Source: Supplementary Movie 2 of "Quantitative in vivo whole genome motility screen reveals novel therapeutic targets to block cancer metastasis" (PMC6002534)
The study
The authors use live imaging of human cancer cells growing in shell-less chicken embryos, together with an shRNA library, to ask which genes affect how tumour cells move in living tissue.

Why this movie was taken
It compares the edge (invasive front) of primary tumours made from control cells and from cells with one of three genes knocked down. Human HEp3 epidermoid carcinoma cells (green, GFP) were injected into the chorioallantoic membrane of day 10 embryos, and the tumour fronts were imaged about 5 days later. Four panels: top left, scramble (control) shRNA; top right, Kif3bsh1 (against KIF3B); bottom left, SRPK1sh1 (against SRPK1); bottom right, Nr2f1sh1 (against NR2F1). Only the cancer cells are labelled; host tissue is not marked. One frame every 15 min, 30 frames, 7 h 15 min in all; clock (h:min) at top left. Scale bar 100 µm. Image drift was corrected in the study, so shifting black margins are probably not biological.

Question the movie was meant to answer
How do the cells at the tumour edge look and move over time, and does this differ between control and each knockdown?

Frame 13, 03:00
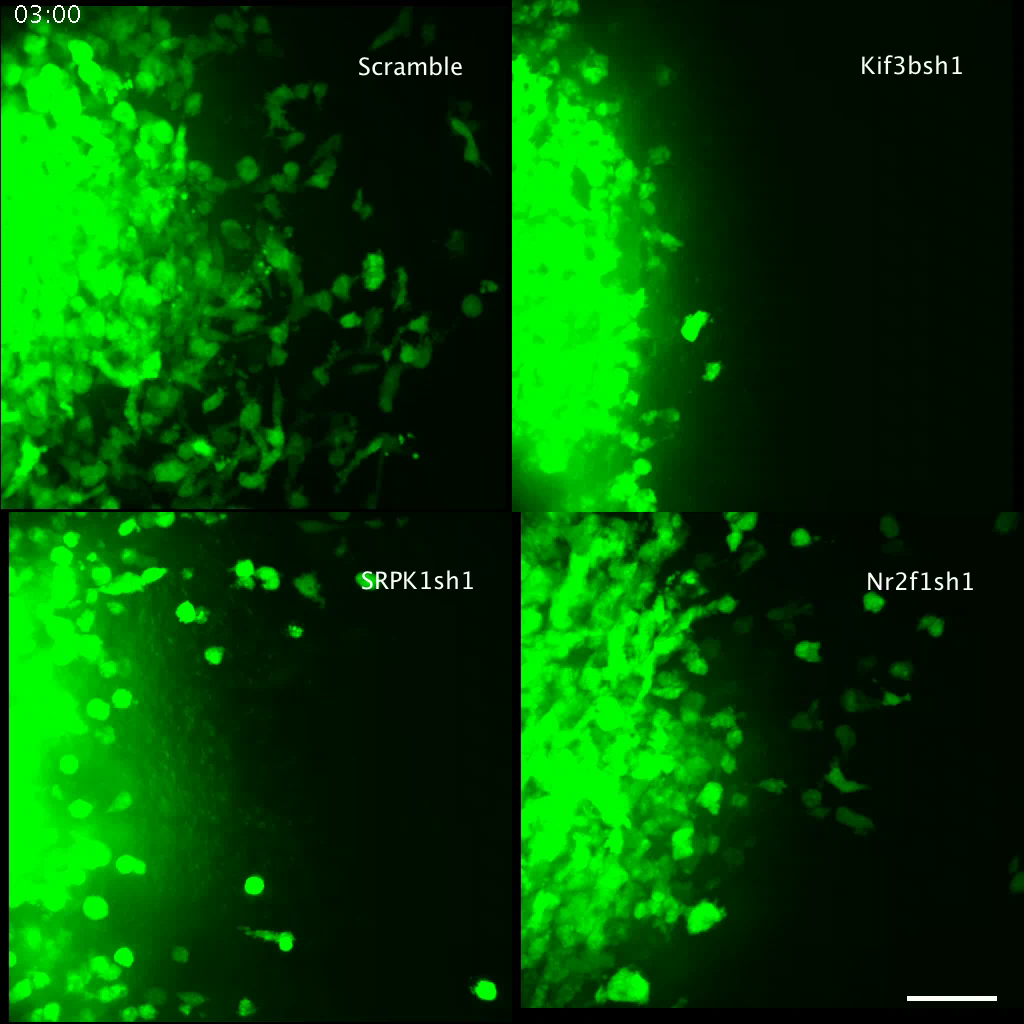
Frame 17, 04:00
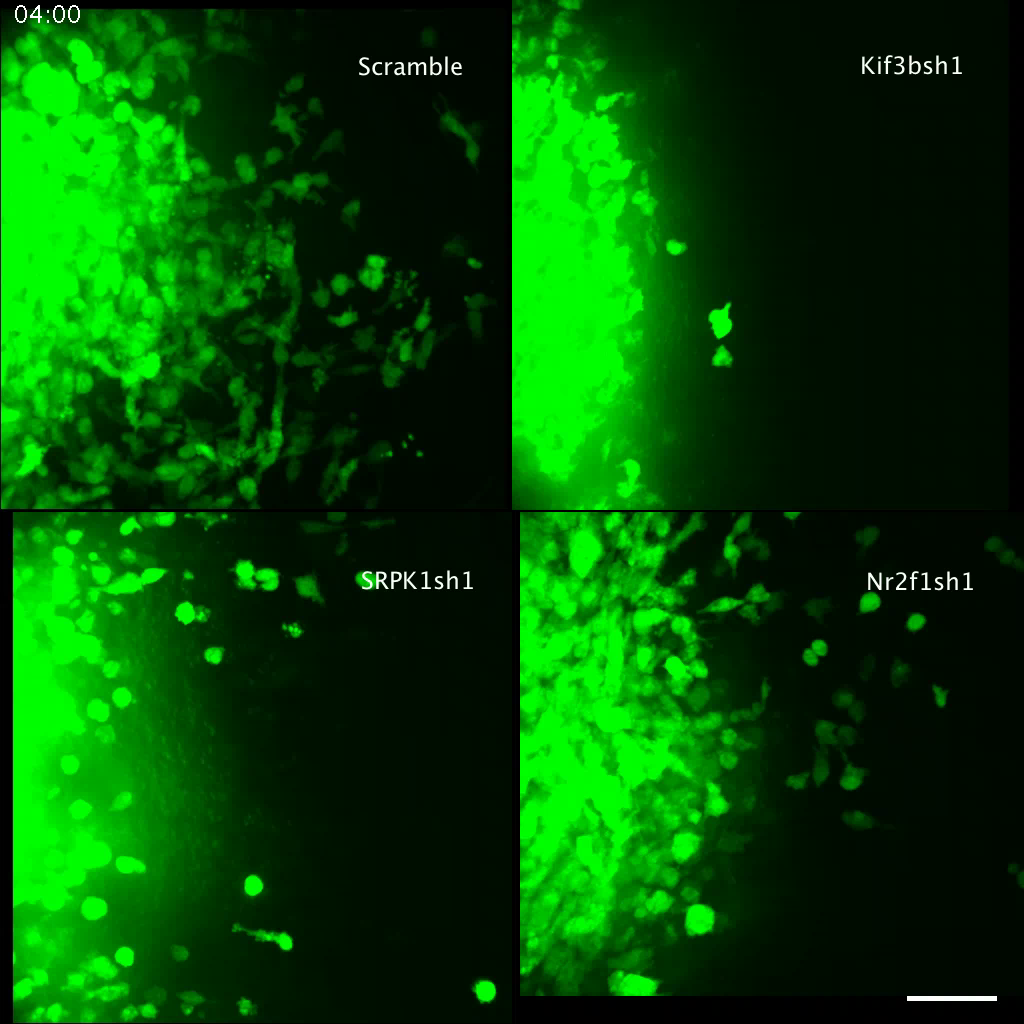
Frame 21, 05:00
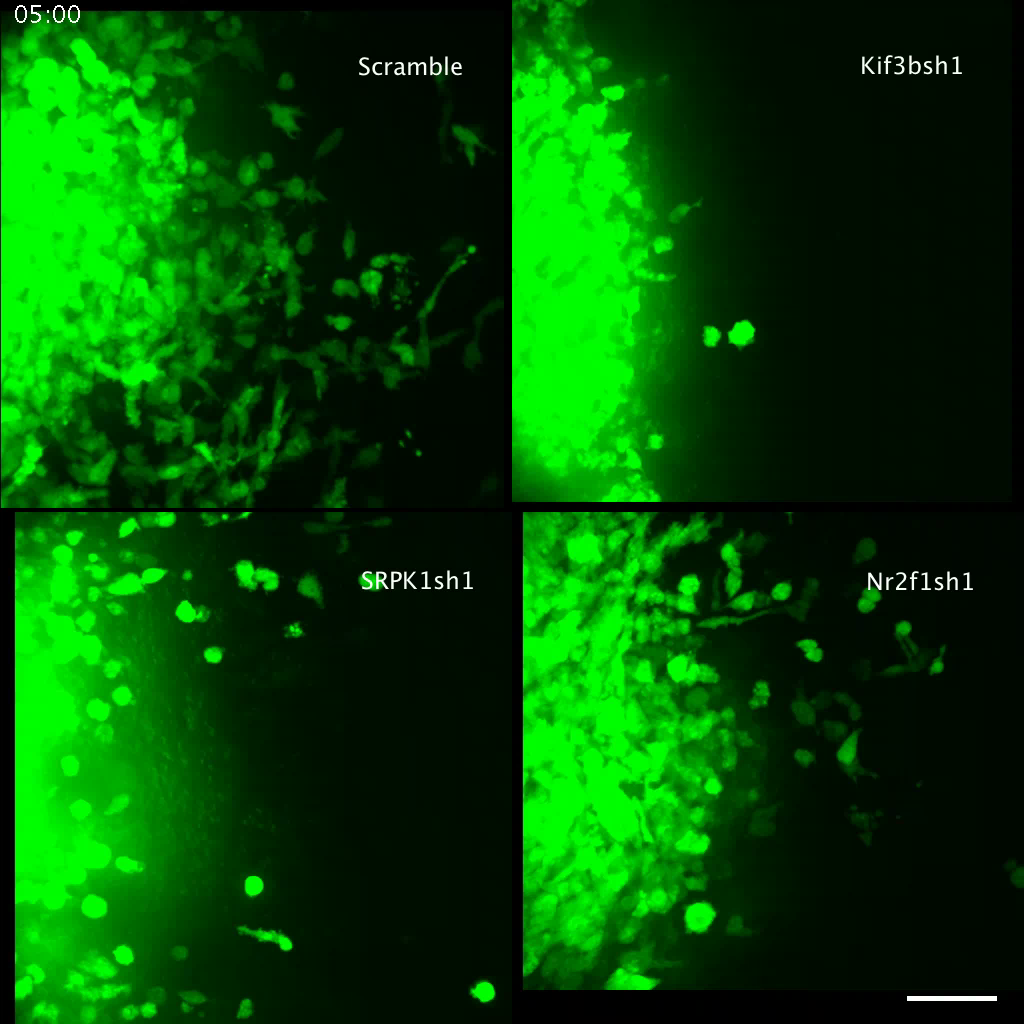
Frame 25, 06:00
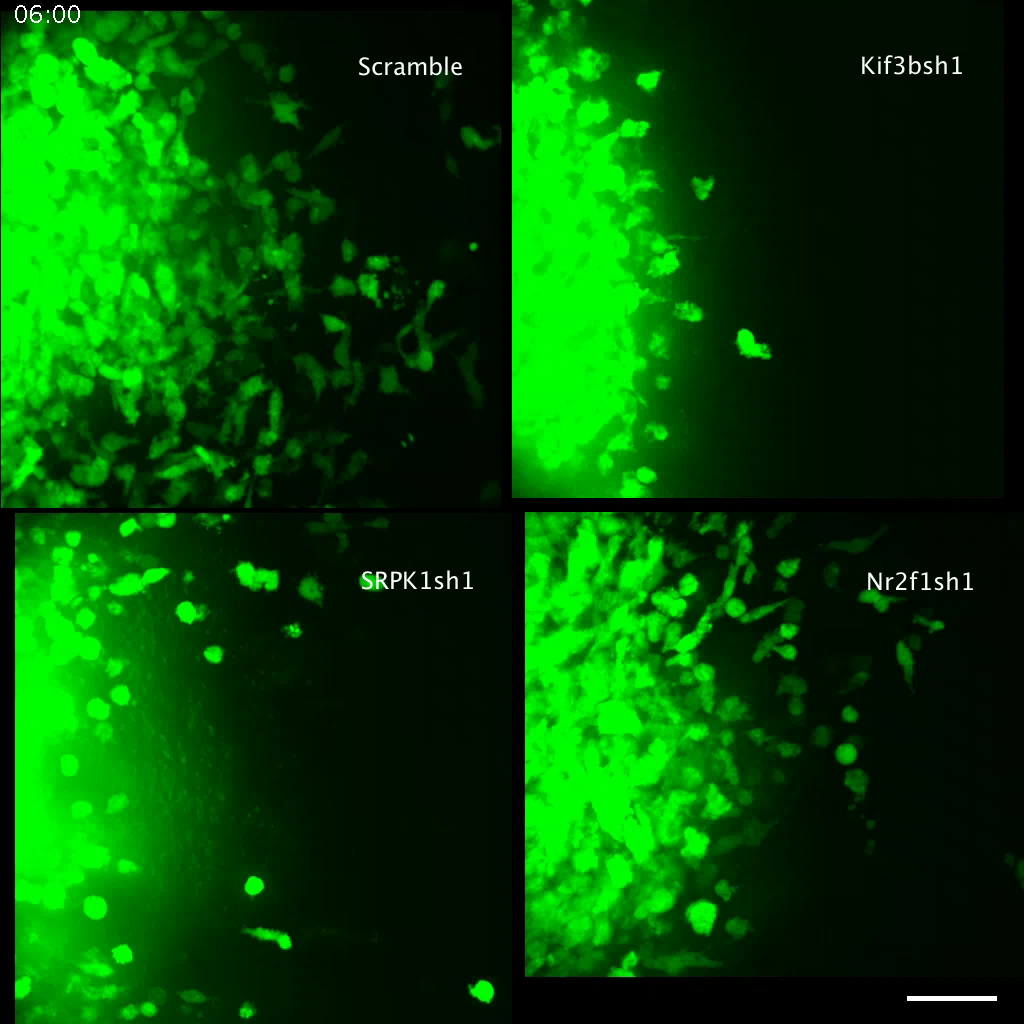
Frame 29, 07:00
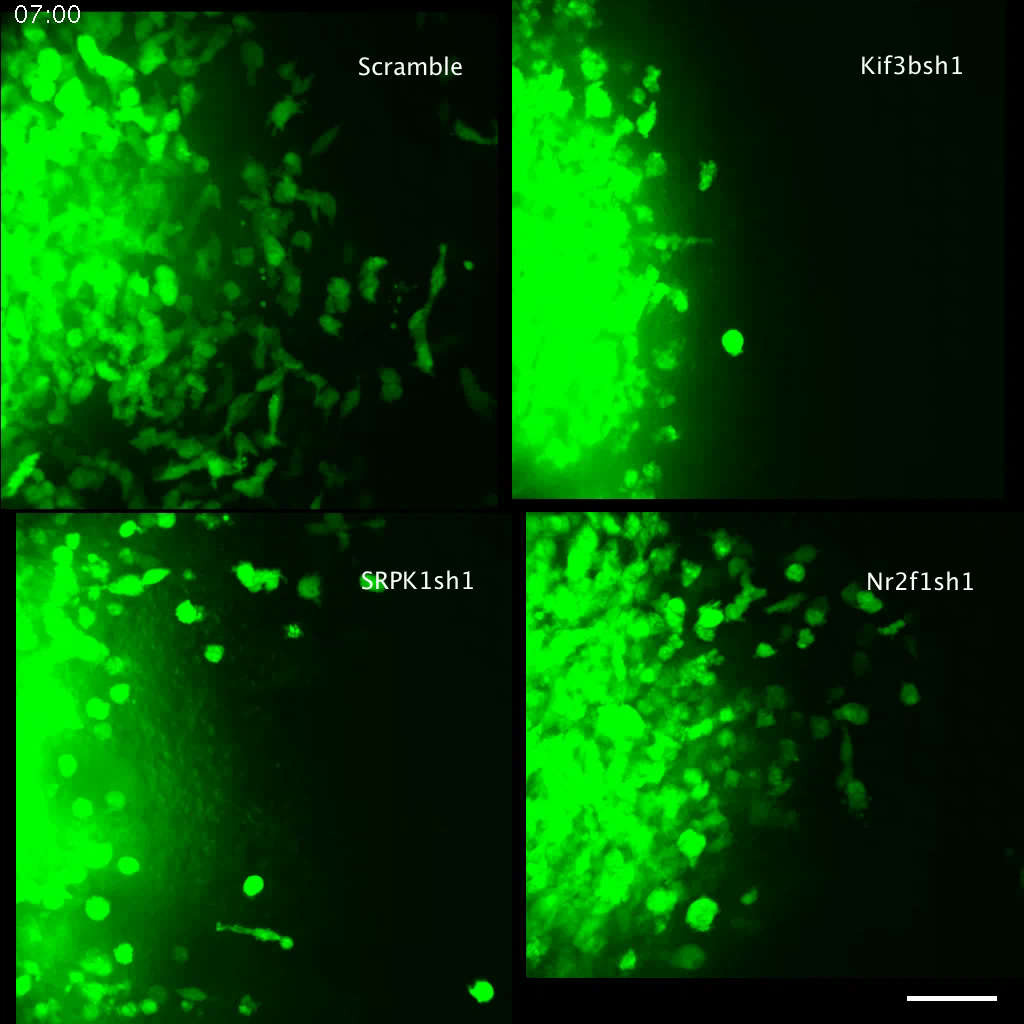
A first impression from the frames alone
An oversized rounded body forms from a branched margin clump and stays put for over four hours without dividing. The frames show the branched clump pull in by 02:30-03:00 and become one large, bright, roughly spherical body with a slightly ragged outline. It looks wider than most nearby round cells and holds nearly the same place to 07:15. Other rounded cells at this front become two daughters within about 30 min, so simple mitotic rounding fits poorly. Possible explanations are prolonged mitotic arrest or slippage, a polyploid giant cell, cell fusion, one cell engulfing another, or a tightly compacted cluster. The notes stop at 'bulky mass' and do not follow its persistence.

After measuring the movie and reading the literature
Oversized tumour body stretches, recoils, stays undivided
At the edge of one tumour, one very large bright body appeared to stretch into two linked lobes, pulled back into a ball about 33 micrometres wide, and stayed put for about four hours without dividing; it could be one unusually big cell or a tight knot of a few cells.

The test that would decide this, counting nuclei or membranes in the original stack, cannot be run on the movie. What follows concerns 1 body in 1 tumour.

The oversized body is real. At the lower margin of the NR2F1-knockdown tumour, a branched bright structure gathers into one compact body by 03:00, is round by 04:00, and stays within about 8 µm until 07:15 without dividing. Once round it is 32.5-34.2 µm wide. A measured NR2F1 cell about to divide was 21-22 µm and a bright Kif3b one about 26 µm; both split promptly. Simple mitotic rounding fits poorly, as the first reader said.

Its origin adds something. By eye, frames 7-8 already show one bright body beside the tumour. At frame 9 it is drawn into two arms, and at frames 10-12 there are two masses joined by a thinning arch. Between frames 12 and 14 the left mass disappears and the right one swells: signal falls from 72 to 21 on the left, rises from 111 to 161 on the right, and the total moves only from 300 to 311. Registration and sharpness show no jump. Transfer of material is the likeliest reading, but it is inferred. The same total also changed by about 10% at other times (263 to 297, and 311 to 280), and the right mass had been growing earlier without loss from the left.

I slightly prefer one large cell that stretched, recoiled and rounded (about 45%) over a tight group of a few cells (about 40%). For a single cell: the linked lobes and the absence of a lasting seam. Against it: two touching Kif3b cells measure 32.3-34.5 µm together, as wide as this body; saturation may hide seams; the site is crowded; and an oversized KIF3B body in Movie 1 later became lobed. The Kif3b pair remained distinguishable, but its cells differed in brightness. Fusion is possible and unnecessary; mitotic arrest and engulfment have little support.

No cause is shown and no link to NR2F1 can be claimed. An oversized body recurs in 1 of 4 other movies, in KIF3B cells; the stretch-and-recoil event recurs in none.

The paper reports motility, invasion and protrusions; I found no giant cells or cell size in its searched text, Fig. 2 or supplementary captions. Giant cancer cells and their routes of formation are already described. This is one unlabelled example of modest interest.

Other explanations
1. Tight cluster of two to four cells, perhaps stacked in depth: about 40%. For: crowded origin; dim cells pass under or beside it at frames 11-19; a touching Kif3b pair has the same width; the Movie 1 KIF3B body became lobed; stack depth 50-60 µm, with projection inferred. Against: the Kif3b pair stayed distinguishable and parted by frame 21. That comparison is weak because those two cells differed in brightness; two equally bright cells might show no seam.
2. Fusion, or re-fusion of daughters: about 10%. For: signal transfer and size. Against: the lobes seem to come from one body with a visible bridge, so new merging is not needed. Membrane continuity untested.
3. Prolonged mitotic arrest or slippage: about 3%. It starts from a branched, retracting state, is too large, and keeps a slightly spiky outline. Chromosomes not labelled.
4. Engulfment: about 2%. No inner outline seen, though saturation could hide one.
5. Focus or drift artefact: below 1%.
An NR2F1-specific effect is not supported: 1 tumour per condition, and an oversized body also occurs in KIF3B cells.

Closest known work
Nearest opened: PMC11269155 (passages), review of polyploid giant cancer cells formed by endoreplication, fusion, failed cytokinesis, slippage or cannibalism. Same: oversized tumour cells and these routes. Left as new: only one live example in a chick embryo of an oversized body that seems to stretch, recoil and persist, with cell number unknown.
PMC6551637 (opened in passages): authors' commentary, no giant cells in passages returned.
PMC12307154 (abstract only): giant cells and daughters at tumour fronts.
PMC5505699 (abstract only): mitosis-driven entosis; no engulfment seen here.
PMC4891019 (abstract only): cytokinesis regression after chrysotile; no preceding mitosis seen here.
PMC6190561 (abstract only): NR2F1 and dormancy, not cell size.

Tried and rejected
Focus or drift jump at frames 12-13: rejected. Spindle rejoining the upper-left neighbours: they stay at 89-95, though the box mixes several cells. Ordinary mitotic rounding: rejected by size and duration. Large isolated bodies above 28 µm at threshold 140: 1 scramble frame (30.4 µm, frame 29), 0 in Kif3b, 0 in SRPK1; not a fair frequency test because control cells are crowded and dimmer, and the shape filter excluded the 32-34.5 µm Kif3b pair found in a check. A contact-tolerant disc detector hit every panel (30, 44, 93 and 128 hits) and was too unspecific to use. Half-maximum sizing failed for two SRPK1 objects (35.5 and 54.2 µm readings not trusted).

